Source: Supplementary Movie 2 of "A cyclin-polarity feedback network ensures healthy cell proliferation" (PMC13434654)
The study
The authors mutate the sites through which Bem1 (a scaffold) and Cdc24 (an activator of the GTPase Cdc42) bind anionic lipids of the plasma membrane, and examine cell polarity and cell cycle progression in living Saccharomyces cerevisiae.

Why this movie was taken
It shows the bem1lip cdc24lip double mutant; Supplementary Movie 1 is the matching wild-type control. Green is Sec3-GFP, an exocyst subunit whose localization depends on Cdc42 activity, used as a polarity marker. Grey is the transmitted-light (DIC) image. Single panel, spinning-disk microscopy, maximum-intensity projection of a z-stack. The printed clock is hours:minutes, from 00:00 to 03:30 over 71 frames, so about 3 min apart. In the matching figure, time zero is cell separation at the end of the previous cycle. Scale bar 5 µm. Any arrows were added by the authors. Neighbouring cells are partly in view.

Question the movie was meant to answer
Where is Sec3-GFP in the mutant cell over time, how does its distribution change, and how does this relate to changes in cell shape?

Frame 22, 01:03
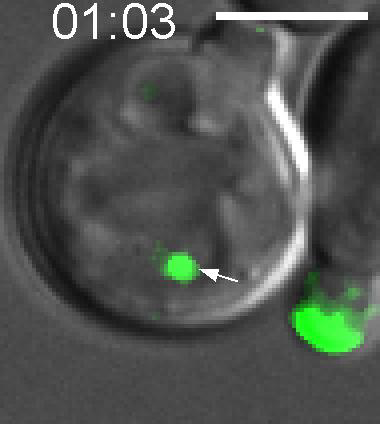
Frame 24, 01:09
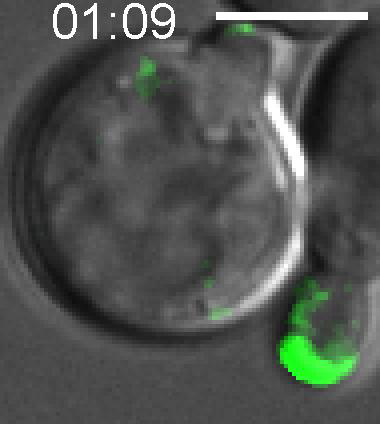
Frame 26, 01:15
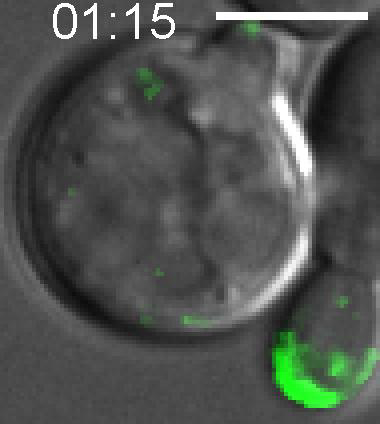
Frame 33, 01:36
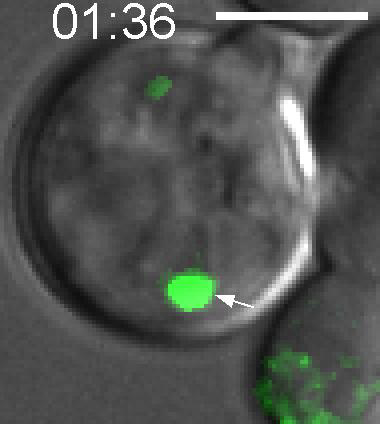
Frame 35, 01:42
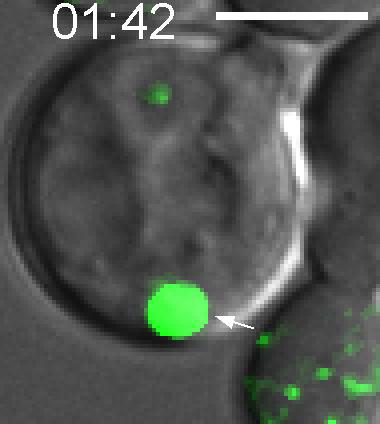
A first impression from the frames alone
The bud-forming site appears within about 1 µm, in projection, of the site that failed 20 minutes earlier. The notes treat the second and third patches as independent choices. Read against the cell outline, the third focus (01:30) lies only about 1 µm from the collapsed second patch (peak 01:03), in a cell nearly 10 µm across. Short streaks at 01:09, 01:15 and 01:24, and weak specks as early as 00:12 to 00:36, fall in the same broad sector. This suggests a spatial memory or a favoured zone that outlives Sec3: residual Cdc42 or Bem1 below detection, early septins, locally altered membrane, or a distal-pole landmark. A failed attempt might prime the next one. In projection the two patches could lie on opposite faces of the cell, which would remove the coincidence.

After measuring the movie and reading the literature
A failed bud site and its near-neighbour retry
In one mutant yeast cell the polarity patch that finally made a bud began about 1 µm (in a flattened image) from a patch that had faded about 25 minutes earlier, but a single such pair could be chance and the one other cell that could test a same-site rule budded elsewhere.

The tests that would show memory could not be run: there is no z-stack, no marker of a lasting trace, and only one failed-to-successful pair here. The one other testable cell, in Supplementary Movie 8C, went against it, budding about 90° from its failed patch.

What is seen is sound. In this mutant cell the second patch peaks at 01:03 and is gone by 01:09. The third, which makes the bud, appears at 01:30 about 0.9-1.1 µm away in projection in a cell 10 µm across. The image drifts about 0.3 µm in between; correcting for it leaves 0.7-0.9 µm, and no frames repeat.

The match is less striking than the title says. The patch moves outward, and once the bud shows, its signal is 2.6 µm from the failed site, partly perhaps by rolling and tip growth. As patch 2 fades, an unmarked focus flares at the opposite end, and another appears beside the coming site just before it. Early specks lie about 2 µm off and vanish before patch 2. Random placement matches this well 3% of the time on a sphere, 4-6% on plausible parts of it, and 7-12% if several earlier foci could have counted.

Depth is unknown. Same-face patches would be about 15° apart, opposite-face ones about 100°. The shallow stacks favour the same face, by inference, and also hide far-side foci.

Some evidence goes against pure chance. Both unbudded Movie 8 cells relight the same two zones, though these may coexist. That would fit a favoured zone that needs no memory of failure. A distal-pole cue is less likely in these haploid cells, with both patches 64-69° off that pole.

The source paper shows the closeness in Fig. 1a without comment and draws successive poles at different places in Supplementary Fig. 1c; its Sec3 graphs plot time, not position. The nearest opened paper, PMC4728132, already describes clusters that vanish and re-form, sometimes elsewhere. What remains is one measured close pair.

Judgement: chance re-formation on open cortex about 65%, static favoured zone about 22%, memory of the failed site about 10% or a little less, other 3%. Measuring successive 3D site distances in the authors' unstable-pole cells would decide.

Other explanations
1. A static favoured zone (geometry, free surface or a cue) that exists regardless of the failure, about 22%. For: patches 2, 3 and the frame 29-30 foci share the lower zone; 2 of 2 unbudded Movie 8 cells reuse zones. Against: patches 2 and 3 are 64-69° from the antipode of patch 1, and the strains are MATa haploids (Supplementary Table 2), in which axial rather than distal-pole budding is expected (established knowledge; a check intro). No landmark was imaged.
2. Local memory left by patch 2 (Cdc42, Bem1, septin or membrane), about 10%. For: onset distance. Against: 0 of 1 in Movie 8C; zone signal falls to near nothing by frame 27. Sec3 cannot report a Sec3-free trace.
3. Anything else, about 3%, including two patches on opposite faces through an artefact of projection. Depth is a geometric condition and not a mechanism: same face gives 13-16° separation (1.1-1.4 µm), opposite face 100-103° (about 9 µm); among random close pairs it is 49:51. Stacks have 10-15 planes at 0.3 or 0.5 µm, at most 7 µm, while opposite faces need about 7.9 µm on a sphere, which leans to same face; flattening or out-of-focus light could undo this. The same limit hides far-side foci.
4. Drift or a spliced frame: tested and rejected.

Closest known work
Nearest: PMC4728132 (opened, passages). Polarity clusters serially assemble and disassemble, sometimes relocating, and a winner can vanish with polarization elsewhere. Same: serial failed clusters. Differs: relocation is stressed, other perturbations. Left as new: one measured close pair in the lipid-binding mutant.
PMC5536948 (opened, passages): transient light recruitment of Cdc24 or Bem1 can bias later polarity to the target. Same: spatial priming. Differs: engineered.
PMC7328677 (opened, passages): review; Cdc42-GTP wanders near the septin ring before the axis settles. Differs: local wandering, no failed attempt.
PMC3577668 (opened, passages): Bud8 and Rga1 bias diploid daughters to the distal pole. Differs: diploid, no failed attempt.
PMC13741952 (abstract only): growth memory through Rax1/Rax2 in fission yeast. Differs: organism, needs past growth.

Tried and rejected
Drift as the cause: real (about 8 px down by frame 31) but correcting it makes the sites slightly closer. Repeated or spliced frames: none in the interval. Early specks as forerunners: about 2 µm off and gone in frames 14-18. Distal-pole placement: 64-69° off, haploid strain. Movie 5 as a repeat: not testable. Automatic angles in Movie 8C after budding: discarded, mother and bud merge in the mask. Saturation: display is clipped, so patch areas are not amounts.

